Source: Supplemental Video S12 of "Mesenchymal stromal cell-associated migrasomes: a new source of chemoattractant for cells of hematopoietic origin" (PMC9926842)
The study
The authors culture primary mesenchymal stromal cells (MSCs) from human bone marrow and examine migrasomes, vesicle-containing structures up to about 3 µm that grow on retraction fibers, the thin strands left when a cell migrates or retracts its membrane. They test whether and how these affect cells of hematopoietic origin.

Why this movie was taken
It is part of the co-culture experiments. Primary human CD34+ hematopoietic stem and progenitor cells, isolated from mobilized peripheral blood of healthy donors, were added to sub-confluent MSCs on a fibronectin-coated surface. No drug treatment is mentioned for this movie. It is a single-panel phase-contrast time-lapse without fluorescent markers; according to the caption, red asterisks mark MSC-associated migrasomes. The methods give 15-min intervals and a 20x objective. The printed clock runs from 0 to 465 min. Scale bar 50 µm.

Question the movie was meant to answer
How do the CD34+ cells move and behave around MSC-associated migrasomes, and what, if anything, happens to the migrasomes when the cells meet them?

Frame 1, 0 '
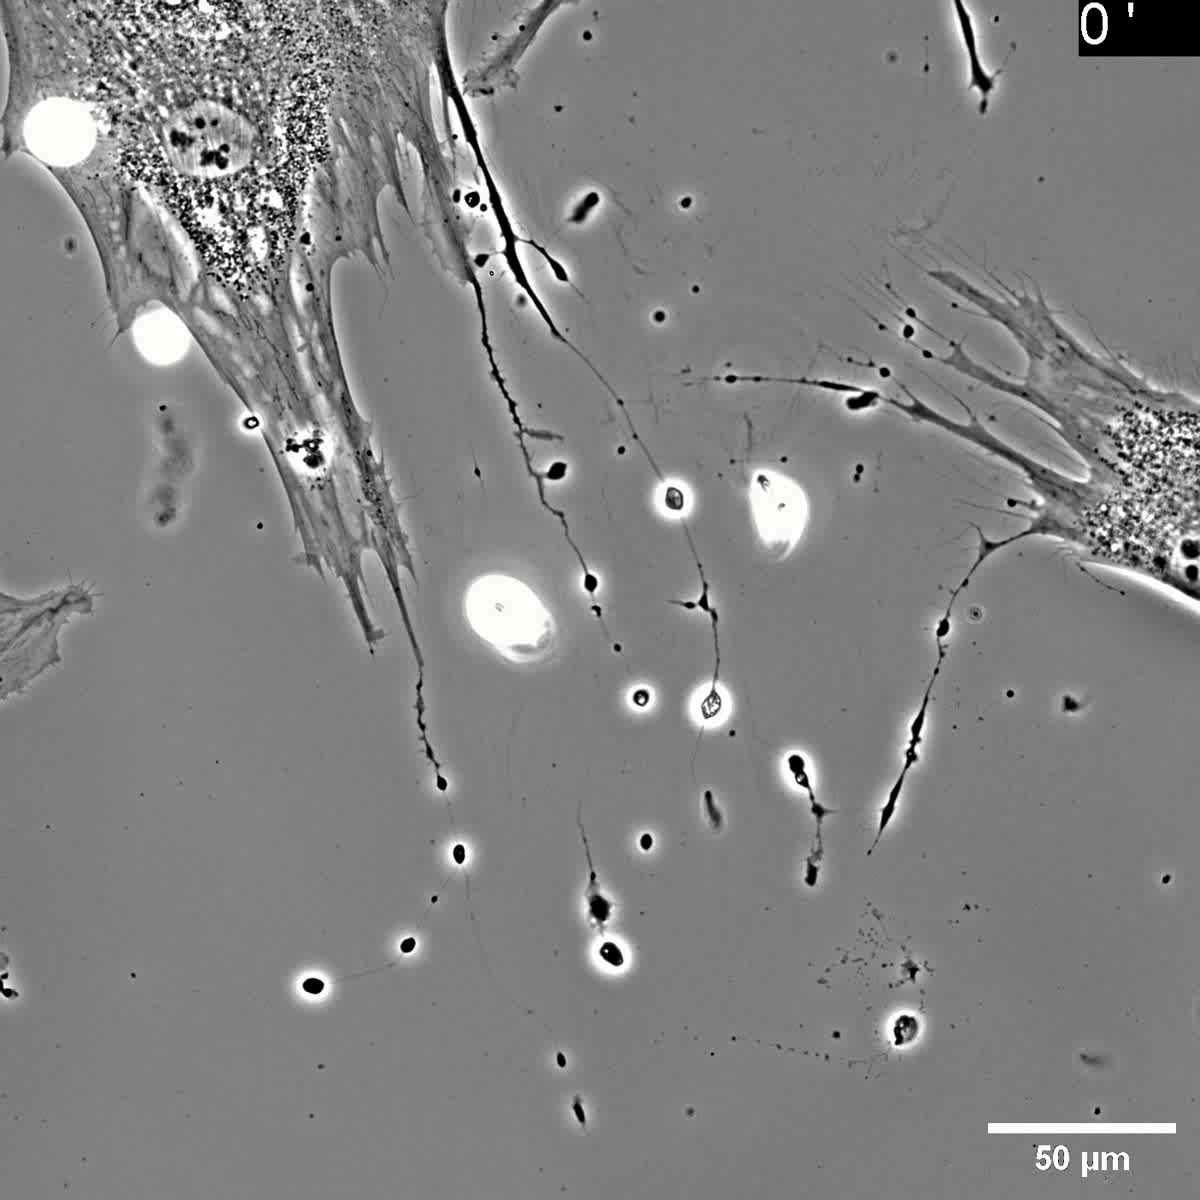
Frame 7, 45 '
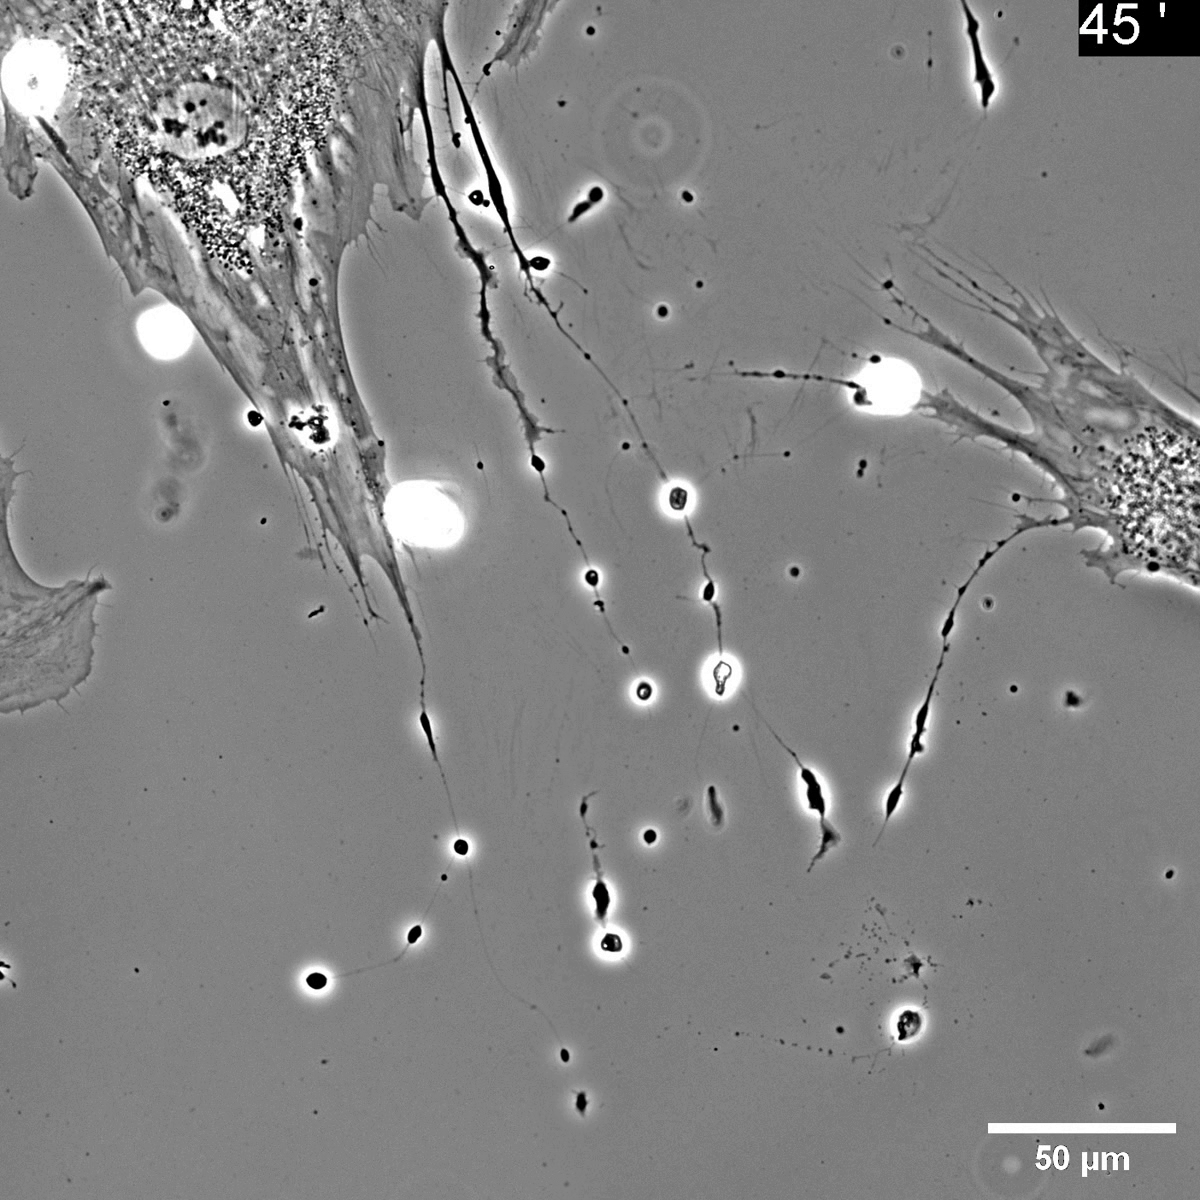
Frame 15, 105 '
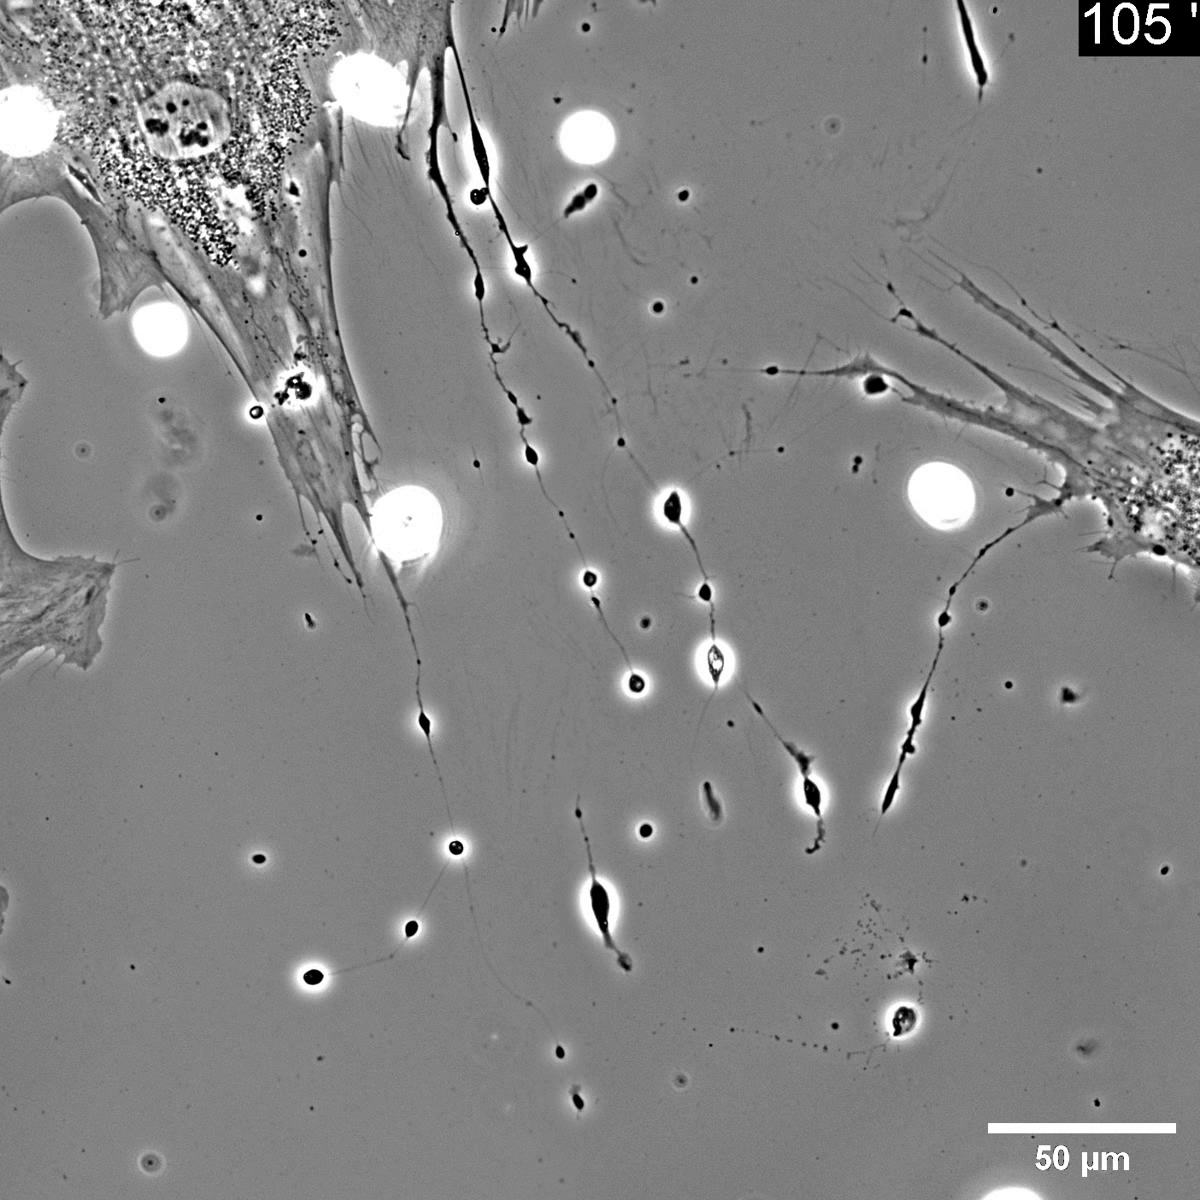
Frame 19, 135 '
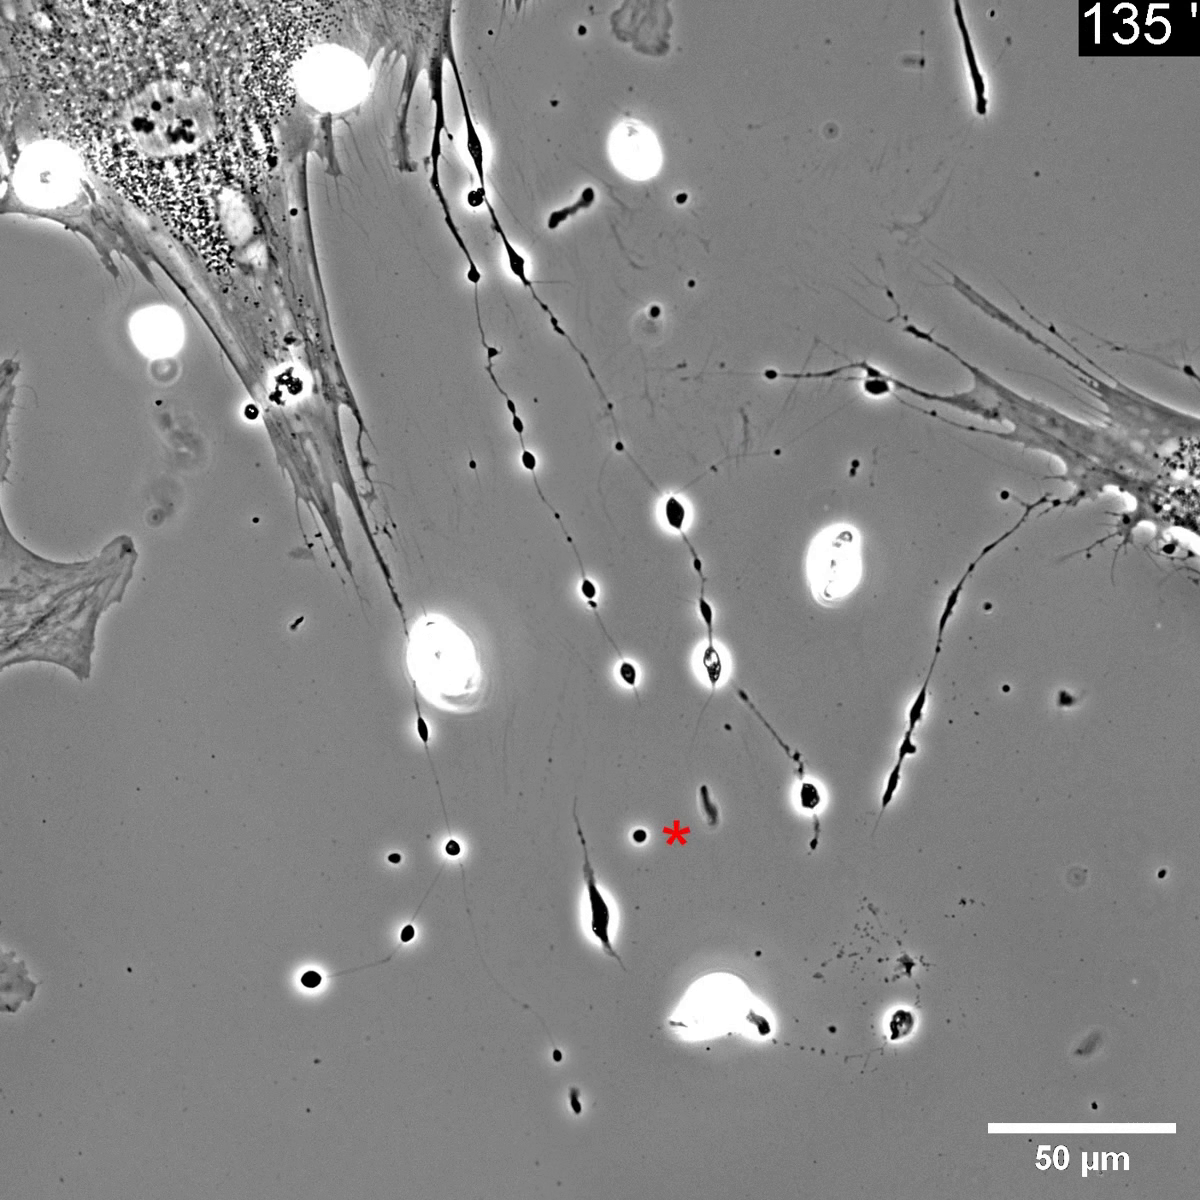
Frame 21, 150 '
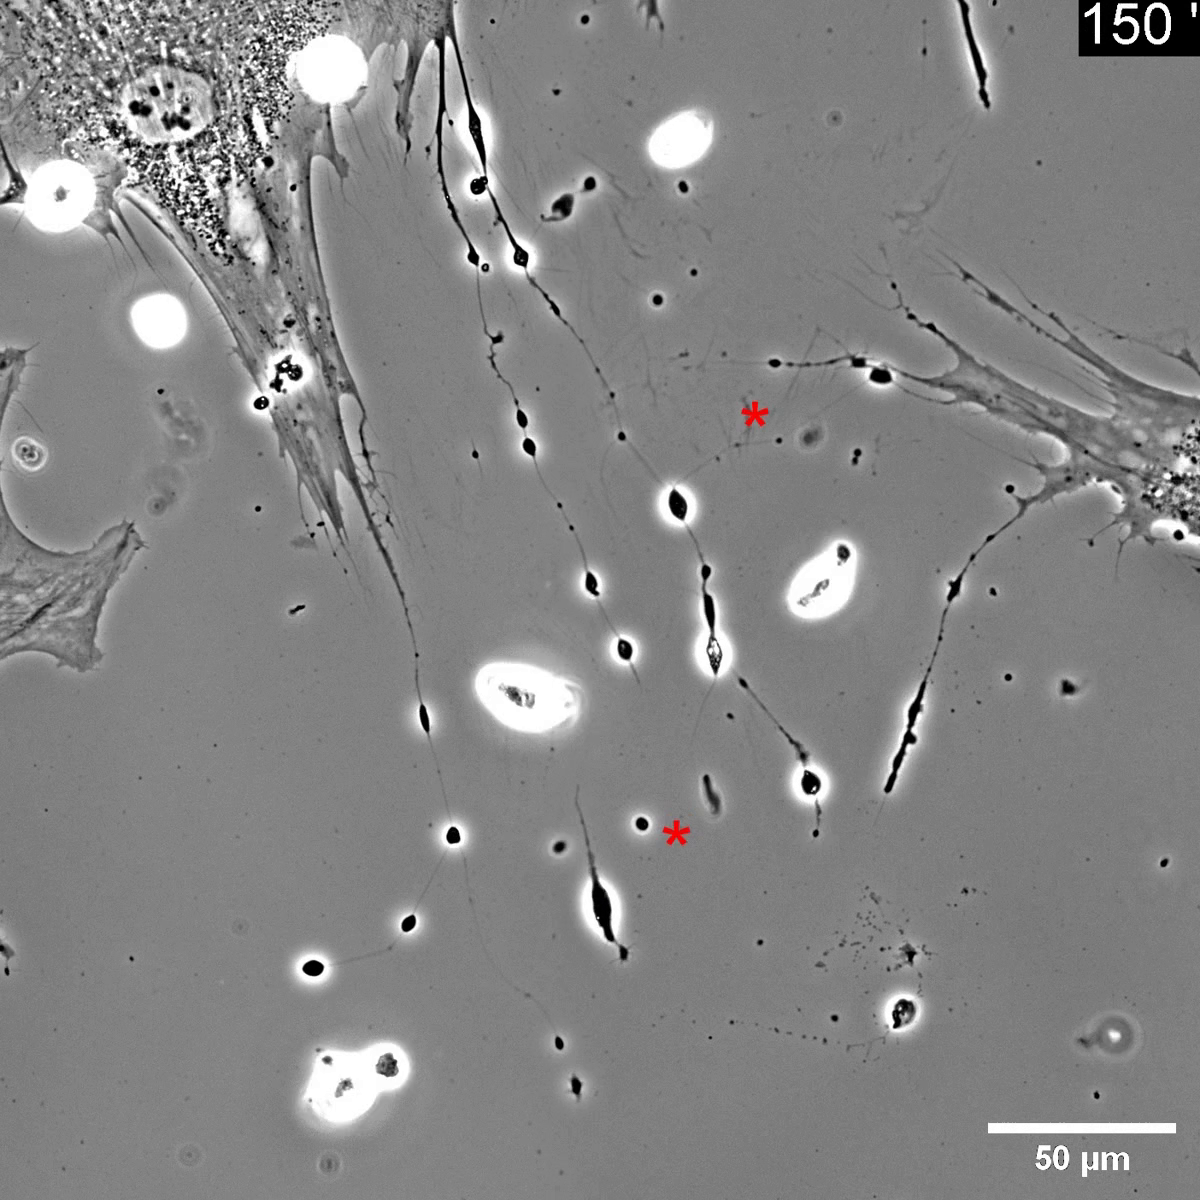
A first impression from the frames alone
Stromal swellings switch repeatedly and reversibly between dark and pale, hollow-looking states. Seen: the textured body is pale at 0 min, darker at 15, pale at 30-75, a dark wedge at 180 after joining a neighbour, pale around 300-315, dark and textured at 330-450, and pale again at 465 min. The swelling above it also alternates early on. Inference: because paleness reverses, it cannot by itself mean rupture or loss of contents. Reversible changes in volume, thickness or vacuoles, or focus, would fit. This weakens leakage as the reading for the isolated migrasome's pale ring at 405 min, and would matter wherever phase contrast is used to score migrasome death.

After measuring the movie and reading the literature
Thick cell beads flip between black and pale
Two of four large beads of stromal-cell material flipped between black and pale and back, usually pale when bunched small, so in this kind of microscopy a pale bead is not by itself a burst one.

First, what could not be tested: bead thickness, volume and contents. Everything about cause below is inference.

Stromal cells leave strands carrying beads. Most are small migrasomes; a few are much larger. Of four large beads measured, two crossed between black and pale and came back. The textured bead is pale at 0 and 30-150 min, black from 180, mottled later, pale at 465. A third bead goes black, pale, black. The bead above the textured one only goes mottled, black, mottled, and a fourth stays black in 32 of 32 images. So the observation holds for the main bead and is weaker for its neighbour.

Global focus does not explain it: neighbours are in opposite states in one image and brightness does not follow debris sharpness.

Paleness goes with a small footprint: -0.91, -0.95, -0.91 and -0.54 in the four beads, and these survive removal of time. Step-to-step changes agree in three of four; the third bead's do not (-0.18). Shift tests reach their floor in two of four. The simplest reading is that a bunched bead is thick enough for phase contrast to turn from dark to bright, as in the round blood cells nearby. Against it, the fourth bead shrinks to 19-21 um2 and stays black, and the minor axis does not rise with paleness; in the textured bead it falls (-0.49). Shrinkage with denser contents would give the same footprint link. I put thickness at 70%.

The reader inferred that reversible paleness cannot by itself mean rupture. That stands for the two beads that reversed. It does not overturn the paper's leakage reading of small migrasomes. In Video S8, six migrasomes that stayed in place after an abrupt change went from -75 to -88 down to -42 to -59 contrast; 6 of 6 stayed below background and none returned to its earlier darkness. Their halo fell by more than half in 3 of 6 and by 28-42% in the other three.

The isolated migrasome at 405 min is one event. Its centre rises to +87 above background, its area falls from 8.9 to 6.7 um2, and its halo falls 4% at once and 17% by 435 min. The bright centre is unlike those six ghosts and suggests compaction, but the halo loss approaches the mildest S8 case and no clean reversal was seen, so partial leakage is open.

None of five other movies shows the reversal, though large beads are scarce there. The paper passages and Fig. 5 do not mention it; Fig. S8 could not be opened. Reversible strand swellings are published. What remains is a modest scoring caution from two beads.

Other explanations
1. Reversible water, volume, density or vacuole change: about 22%. For: a smaller footprint can mean shrinkage and higher index rather than greater height; mottling; missing minor-axis link. Against: area link alone does not require it. No test here separates it from thickness.
2. Focus or z-motion of single bodies: about 5%. Against: no link with debris sharpness, neighbours in opposite states in one image. Local z-motion is not excluded.
3. Rupture then resealing: about 3%. Against: broad halo mostly kept in both states (about 170-195k in most unobstructed frames), though it is partly saturated; S8 ghosts do not recover.
4. Compression or duplicate frames: rejected (frame 1 alone is blocky).

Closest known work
Nearest opened: PMC9926842 (source, passages and Fig. 5): phase-shift change in small migrasomes read as leakage, same optics, one-way. What is left as new: in 2 large beads the pale state reverses.
PMC9950420 (passages opened): some migrasomes form and shrink back, in fluorescence; reversible size, not phase contrast. PMC11900186 (passages opened): hypotonic bulges on retraction fibres vanish after 3-5 min; provoked. PMC5364506 (passages opened): halo artefact and thickness from phase maps; no migrasomes. PMC7886671 (passages opened): partly reversible axonal varicosities. PMC9023195, PMC11103717: search results only, not opened. That thick objects reverse in phase contrast is established knowledge; checks gave no open paper stating it for migrasomes.

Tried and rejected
Global focus as driver and synchrony between bodies: not found. Halo total as state marker in the large body: rho -0.01. Minor axis as thickness proxy: failed, opposite sign in the large body. Aspect ratio: no link in the large body. Small area as a sufficient condition: refuted by the lower-right body. Halo loss as a clean ghost rule: not clean, since S8 losses range from 28% to 73%. Automatic tracking of the isolated migrasome drifted, redone by hand; its 450-min values are mis-centred or overlain by a cell's glow and not used. Checks printed no text; 18 gave pictures. Many of the 27 S8 detections are detachments or cell passages and were not used. Segmentation failed at 75 min (large) and 180 and 345 min (third).

